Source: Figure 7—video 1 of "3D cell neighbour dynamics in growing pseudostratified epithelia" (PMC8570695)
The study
The authors use light-sheet microscopy and 3D cell segmentation of embryonic mouse lung to study how epithelial cells are shaped and arranged with their neighbours, through the tissue thickness and over time.

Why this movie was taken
It shows the 3D segmentation of a small patch of 15 epithelial cells in an E12.5 lung explant carrying Shh-GFP-Cre/+; ROSA-mT/mG. Green is membrane-targeted GFP, which marks epithelial cell membranes. The solid coloured shapes are computer-made iso-surfaces, built by interpolating between membrane outlines drawn on successive planes along the apical-basal axis; each colour is a cell identifier. It is a single-panel volume rendering. Imaging was every 20 min; the printed clock runs from 0 to 180 min. Scale bar 30 µm. The caption says CUBIC-cleared lung tube, but the text and figure legend describe a live cultured distal lung bud, which fits a timelapse. Which face of the patch is towards the viewer is not stated.

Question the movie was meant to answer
What do the 3D shapes, sizes and relative positions of individual epithelial cells do over three hours in a cultured lung epithelium?

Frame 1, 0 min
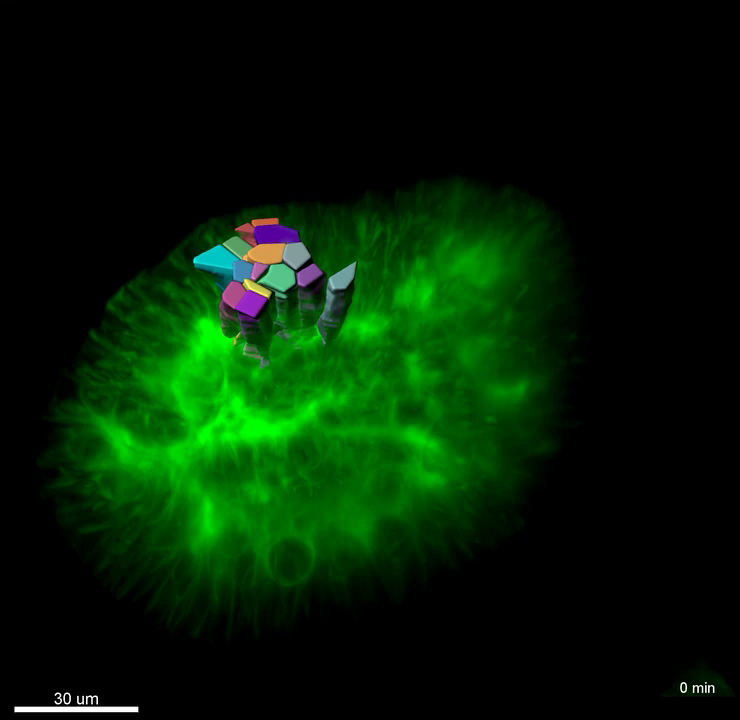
The distal lung bud at E12.5 is a closed tube of pseudostratified epithelium around a lumen. Each cell normally reaches from the basal lamina outside to the apical, lumen-facing surface, where junctions bind it to its neighbours. Because the cells are thin and tightly packed, nuclei sit at staggered depths. In such epithelia, nuclei move along the apical-basal axis with the cell cycle and cells bulge around them, so width and neighbours can differ between depths. Shh-driven Cre switches epithelial cells to membrane GFP, which outlines them here as fine membranes radiating toward the bud margin around a brighter interior band, probably the crowded apical membranes lining the lumen. A ring about 12 µm across may be a cell rounded for mitosis, though one frame cannot establish that.

The reconstructed cells are already irregular: their exposed ends are unequal polygons, from slivers to faces roughly 10 µm wide, and their shafts swell and narrow along their length. The shafts point inward, suggesting that the exposed ends are basal, but this remains a guess. The gap beside the outlying cell probably holds unsegmented neighbours rather than empty space. This sets the baseline for asking whether cells reshape, change size or exchange neighbours over three hours.

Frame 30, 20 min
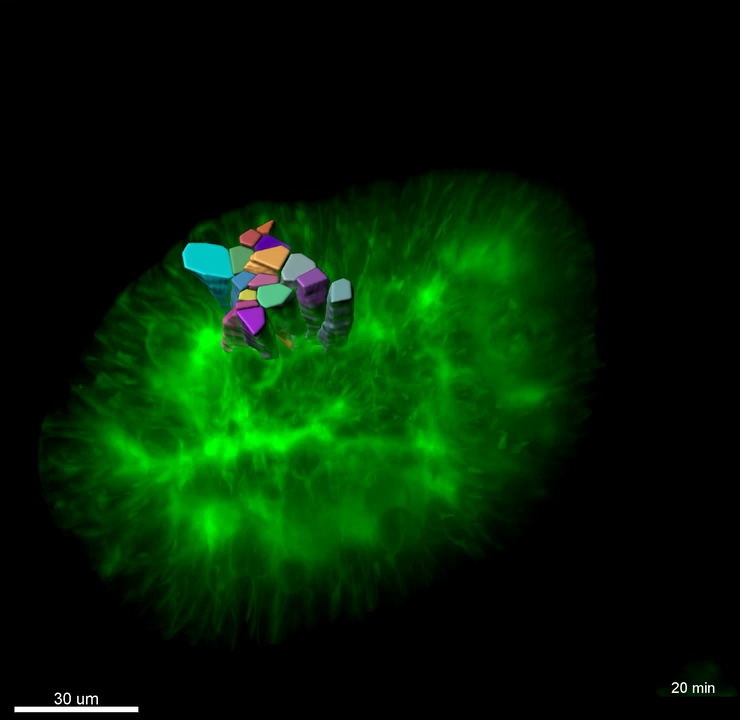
The epithelial cells are redistributing their width and contacts within 20 minutes, too fast for growth alone. At the exposed ends, the cell at the patch's outer flank broadens from a wedge to a polygon about 12 by 8 µm, while the large cell near the bud margin shrinks to a small triangle. Another narrows to a sliver that now lies between two former neighbours, apparently breaking their contact at this level; they may still touch deeper. Such partial exchange fits nuclei and cytoplasm shifting along tightly packed cells, with neighbours yielding, though nuclei are unlabelled. Cortical tension could also contribute, and redrawn outlines or a slightly different end plane could exaggerate these changes.

The outlying cell becomes blunter and lies closer to the patch, while a gap opens beside a central cell, probably over unsegmented neighbours. The earlier rounded outline is no longer evident; whether that cell divided or left view is unclear.

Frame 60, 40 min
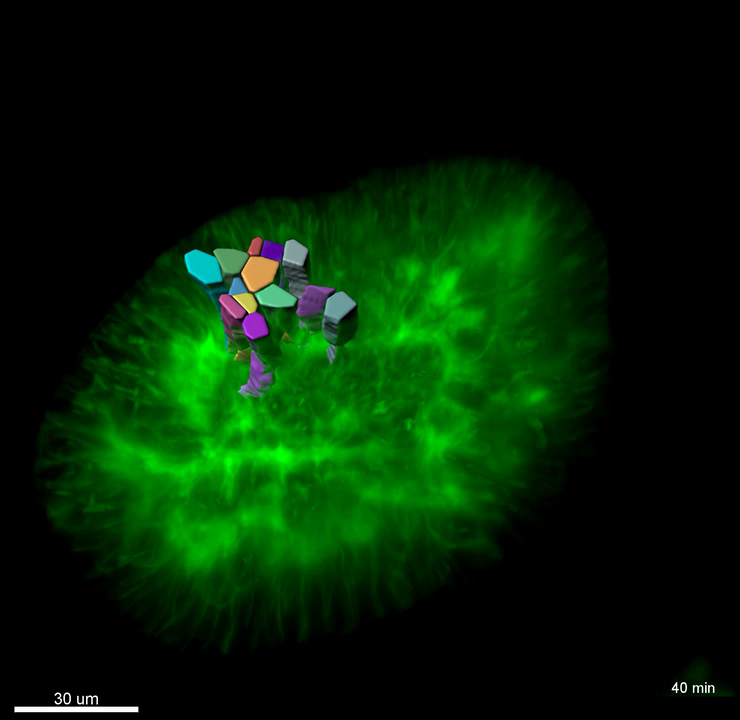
The epithelial cells keep trading width and contacts, and some changes reverse quickly. The flank cell's exposed end narrows from about 12 to 9 µm while its neighbour widens, so the earlier broadening was not steady growth. The outermost small cell at the margin and a central narrow cell no longer show exposed ends; the larger marginal cell that had shrunk to a triangle persists as a square about 5 µm wide. Where the central cell lay, two cells it separated now meet, restoring a contact they had at 0 min. The missing cells may still persist deeper, and inconsistent end planes or outlines could mimic their loss.

The outlying cell's end widens from about 5 to 8 µm, and its shaft now bulges above a thin inward process. This fits a nucleus and cytoplasm filling one level and leaving a narrow process elsewhere, though no nucleus is marked. A neighbouring cell's end separates from the central group, exposing an oblique shaft. A slender process reaching toward the bright interior strengthens the guess that the exposed ends are basal; it may only have become visible rather than grown.

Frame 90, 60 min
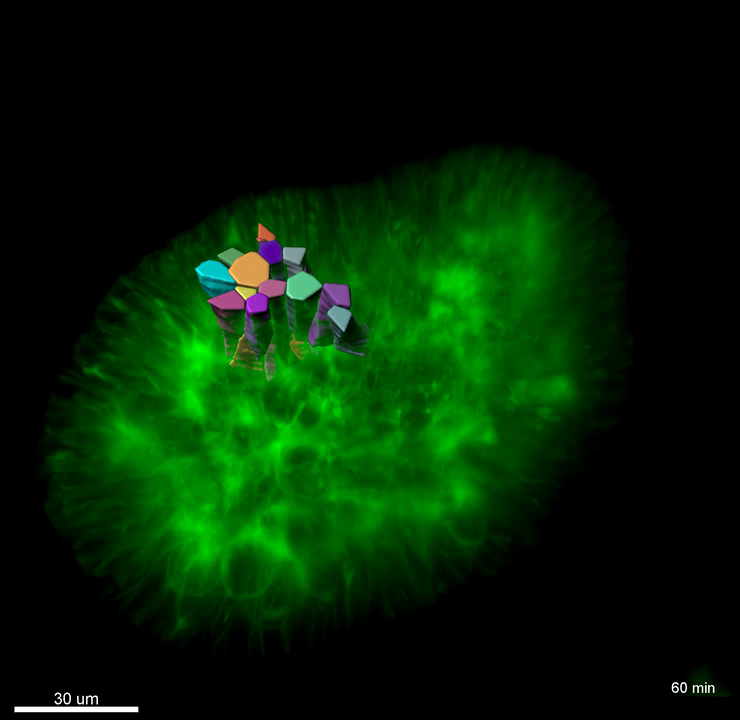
The epithelial cells keep shifting bulk between depths, and contacts lost at one level can return. A central cell shows an end again, about 7 µm across, separating the two cells that met in its absence. The earlier exchange was therefore transient or confined to this level, and the cell probably persisted deeper. Another small cell disappears from the surface nearby, letting its larger neighbour contact a cell it had separated. A small triangular end also reappears near the margin.

The outlying cell's end narrows from about 8 to 5 µm while its deeper shaft looks broader, fitting nucleus and cytoplasm moving away from the exposed face, though its volume is not measured here. The long inward process is no longer visible, so changing segmentation depth or angle remains a serious alternative.

Elsewhere in the bud, rounded membrane outlines are clearer, including one about 12 µm across near the opposite margin. It could be a mitotic cell, but the membrane view has shifted and no division is seen.

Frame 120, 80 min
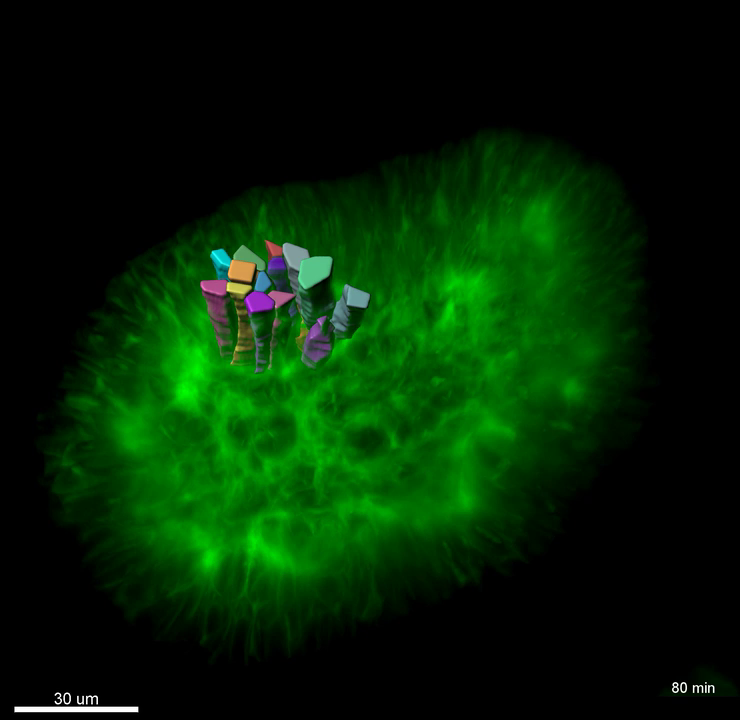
The cells are moving width along their axes, most clearly in the outlying cell's neighbour. Its exposed polygon, about 7 µm across, is gone; the cell tapers to a point short of the patch surface and is broad deeper in, with a swelling about 8 µm wide. If that surface is basal, this fits nucleus and cytoplasm moving lumenward, perhaps before division, but no rounding or split is seen. A thin process to the surface could also have been missed in outlining. The outlying cell, now separated from it, widens again to about 7 µm, so its earlier narrowing did not last.

In the central group, the largest end shrinks from about 10 to 6 µm, the flank cell narrows and a sliver-like cell broadens. Another cell emerges between the largest cell and a former neighbour, separating them at this level. The patch also appears more tilted, so apparent lengths and gaps are unreliable. Rounded outlines about 10 µm wide now appear in the bud interior, possibly mitotic cells.

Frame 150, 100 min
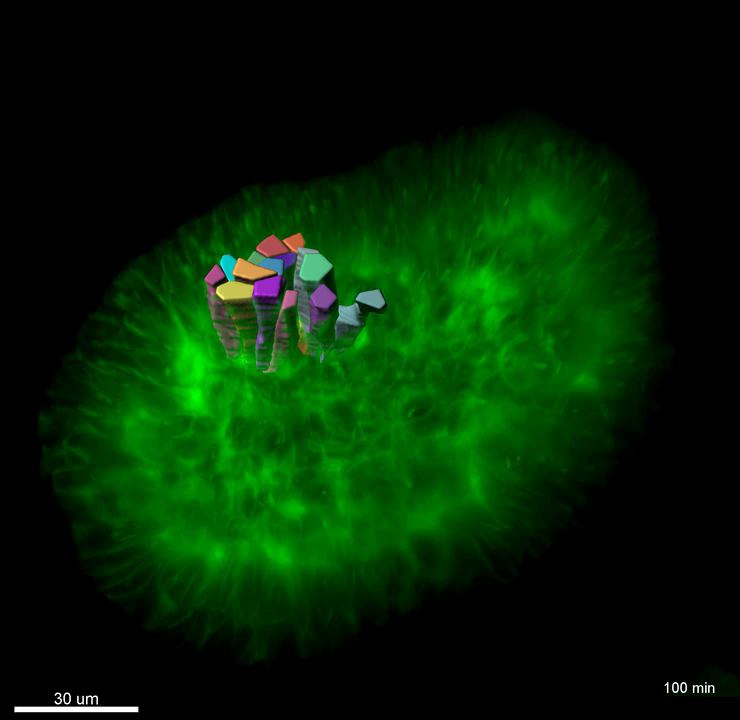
The epithelial cells refill the exposed level, and the interval supports persistence rather than loss: all fifteen ends now seem visible. The outlying cell's neighbour, tapered short of the surface at 80 min, again has a polygonal end about 6 µm wide. That weakens the idea that it was withdrawing to divide; nucleus and cytoplasm may have moved back, or a thin process was missed in outlining. Near the margin, another end reappears, probably of a cell previously visible only deeper.

Gains and losses sit side by side: the sliver-like cell widens from about 5–6 to 9 µm and meets the flank cell, while the cell on its outer side narrows from about 6 to 5 µm. A square central end stretches into a wedge that appears to reach a cell it previously did not touch. The outlying cell now has a broad deeper body, narrow neck and flared end, consistent with bulk held deeper while an outer foot remains. Its offset end could partly reflect a changed view. The interior rounded outlines are less distinct, without a visible division.

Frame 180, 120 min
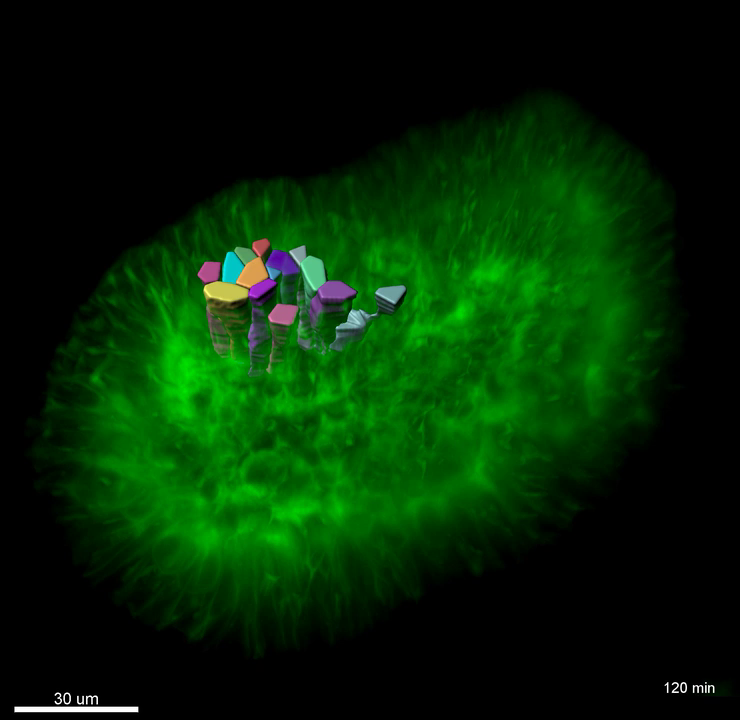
The epithelial cells keep moving their bulk between depths, and the outlying cell shows how thin the link can become. Its neck narrows to a thread about 1 µm wide between a deep, broad body and a 7–8 µm end, which now lies farther from the patch. If that end is basal, the cell probably keeps its outer foot while nucleus and cytoplasm sit lumenward, although interpolation between offset outlines could exaggerate the thread.

Its neighbour does the opposite, broadening from about 6 to 9–10 µm at the exposed end, so filling is not coordinated across the patch. A slender cell on the inner side widens from about 3 to 7 µm, while ends near the margin shrink and one disappears, probably persisting deeper. The central wedge retracts to a compact polygon, so its stretch was brief.

Away from the patch, a rounded outline about 11–12 µm across becomes distinct, possibly a mitotic cell, but no split is visible.

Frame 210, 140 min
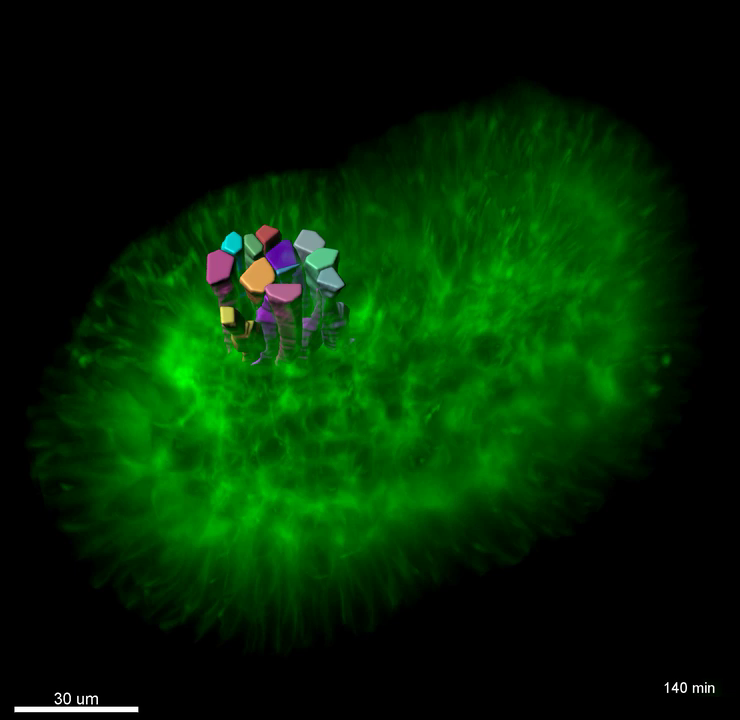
Three cells facing the bud interior pull their bulk away from the exposed level together, and neighbours close over part of the space. The broadest, about 10 µm across at 120 min, shrinks to a face only 3–5 µm wide and loses its four contacts at the exposed level. That face now sits about 6 µm from the nearest other end, either deeper or shifted sideways, which one view cannot separate. The narrow cell beside it tapers short of the surface but stays broad below, and the outlying cell's neighbour shows only deep fragments. If that surface is basal, this fits nucleus and cytoplasm moving lumenward, though missed thin basal processes could make the cells look detached.

The slender inner cell widens to about 8 µm and meets a central cell across the vacated space, a neighbour change at this level. The outlying cell's end now abuts the patch, roughly 15 µm closer. Such a jump in 20 minutes makes the earlier thread-like neck more likely an outlining or interpolation error than real anatomy.

The rounded outline elsewhere is no longer distinct, with no division seen.

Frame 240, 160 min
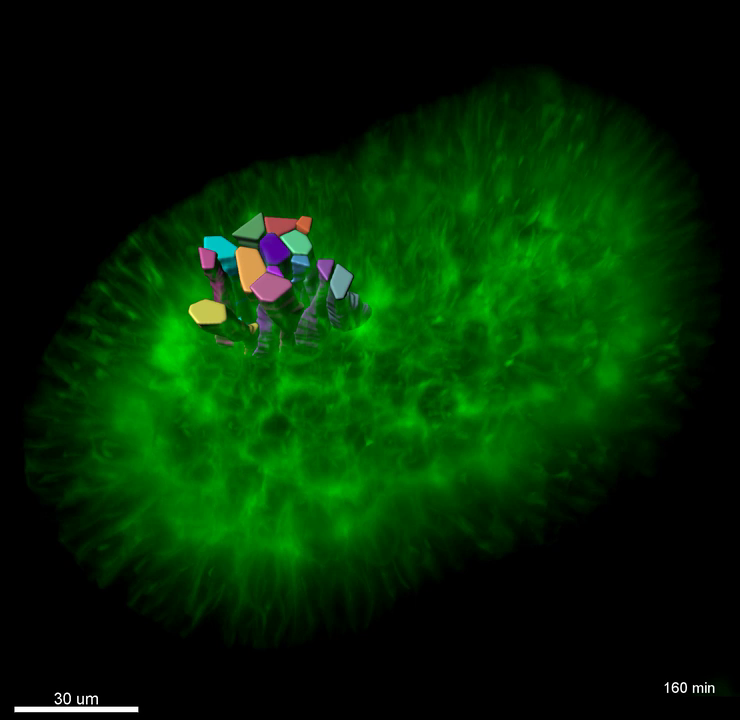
Two of the three cells that had withdrawn begin to refill the exposed level, while the third regains width without regaining its place. That third cell's end broadens from 3–5 to about 9 µm but stays about 7 µm from the nearest segmented end, and its shaft slants back toward the group below. Its contacts at this level have therefore not returned, although deeper ones may persist; its offset could be real splaying or a misplaced outline. The narrow cell once beside it and the outlying cell's neighbour regain only small ends, about 4 µm wide, and the latter still broadens below. This fits slender outer processes persisting while cell bulk shifts, and argues against withdrawal for division; missed thin processes could also explain it.

The slender inner cell keeps its contact with the central cell, so that neighbour change outlasts the gap's first appearance. Meanwhile the flank cell widens from about 5 to 8 µm as the neighbour beside it narrows from about 6 to 4 µm, and one large marginal end disappears while a small one returns. The outlying cell leaves the central group again and lies against its returned neighbour, strengthening the case that its abrupt shifts partly reflect outlining or view. Interior outlines 9–10 µm wide may be mitotic cells, but none splits.

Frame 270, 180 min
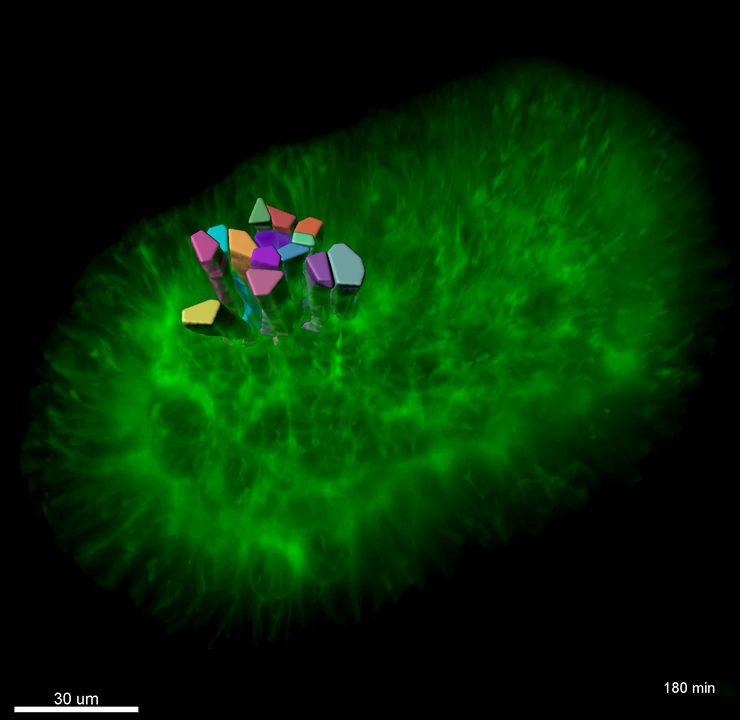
The epithelial cells end the three hours still moving bulk along their axes, with the clearest case in the outlying cell. Its exposed end broadens from about 5 to 9 µm and more than doubles in visible area, becoming the largest in the patch, while the bulge beside and below it is no longer seen, as expected if contents shift toward that face rather than the cell growing. If the face is basal, nucleus and cytoplasm are probably moving outward, though the wider end or a changed viewing angle could hide the bulge.

The narrow central cell and the outlying cell's neighbour continue refilling, from about 4 to 6–7 µm. The narrow cell now separates two cells that met at 160 min and touches another across a former gap, so these contacts depend on local width at this level. The flank cell narrows from about 8 to 5 µm as the neighbour beside it regains about 6 µm. The displaced cell facing the bud interior keeps an end about 9 µm wide, still about 9 µm from the nearest segmented end, so its separation has now lasted three time points.

Rounded outlines about 11 µm wide near the opposite margin may be mitotic. No segmented cell visibly divides, and volume is unmeasured; reshaping is better supported than growth, although inconsistent outlining may exaggerate its speed.

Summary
The distal lung bud is a tube of tall, tightly packed epithelial cells that share limited width at every depth. A cell that fills one level must squeeze neighbours there or displace them. In other pseudostratified epithelia, nuclei moving with the cell cycle drive much of this; here nuclei are unlabelled, so that cause is probable. In E12 mouse forebrain, nuclei moving apically cover about 45 µm in about 155 min, or some 6 µm per 20 min on average (PMC11659106), so shifts of a few micrometres per interval are plausible.

At 0 min the cells already had unequal polygonal ends and irregular shafts. By 40 min some ends had narrowed or disappeared and neighbours met across them. One returned at 60 min, and all fifteen seemed visible at 100 min, so most losses were probably local to that depth. At 140 min three cells on the interior side gave up the exposed level while a slender neighbour widened. By 160 min two of them had small ends again, but the third, though broad, lay apart from the group and stayed apart at 180 min. At 180 min ends were still widening and narrowing, and no segmented cell had visibly divided. The exposed ends average roughly 20 µm², closer to the basal than the much smaller apical faces in the study's surface movie, so the exposed face is probably basal, though this is unproven. Hand outlining, interpolation and a changing view probably exaggerate some jumps.

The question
The movie answers partly. Shapes clearly change: cells differ in width along their length, and exposed ends widen, shrink, vanish and return, as at 0, 40, 100 and 140 min. Relative positions also change at the exposed level. The large central cell of 0 min is broad at 100 min but only a sliver among other neighbours at 180 min. One pair of central cells meets at 0 and 40 min but is separated at 20 and 60 min, so some contacts reverse at every interval. Others last longer: the cell that lost four contacts at 140 min had not regained them at 180 min.

Size is not answered: end width is not volume, and no measurements are shown. Whether contacts change through the full cell depth is also unclear, because most shafts are hidden. Abrupt displacements of the outlying cell show that segmentation and viewpoint limit frame-to-frame conclusions.

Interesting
1. The whole bud's visible outline lengthens steadily from roughly 140 to 180 µm between 0 and 180 min, and widens less, while the patch stays about 40–45 µm across. Growth or stretching could be concentrated elsewhere. Confidence is low to moderate: the larger bud in the study's wide-field three-hour movie also lengthens, but only by about a tenth, so tilt, flattening or drift could contribute here. Tracking landmarks in 3D and mapping tissue strain and divisions would test this.

2. Three cells give up the exposed level together at 140 min; by 160 min two regain small ends and the third is broad but displaced. Local pressure or shared contractility could couple them, whereas independent nuclear movements should coincide less often. Confidence is low, since one outlining error could affect several cells. Imaging every 2–5 min with nuclear and myosin reporters, blind repeat segmentation and myosin inhibition would separate these explanations.

3. Rounded membrane outlines about 9–12 µm across recur outside the patch, including at 0, 60, 120 and 180 min. They could be mitotic cells forcing neighbours aside. Confidence is moderate that they are rounded cells but low that they are dividing; small lumen cross-sections are an alternative. A live histone reporter, or fixation and phospho-histone H3 staining, would decide.

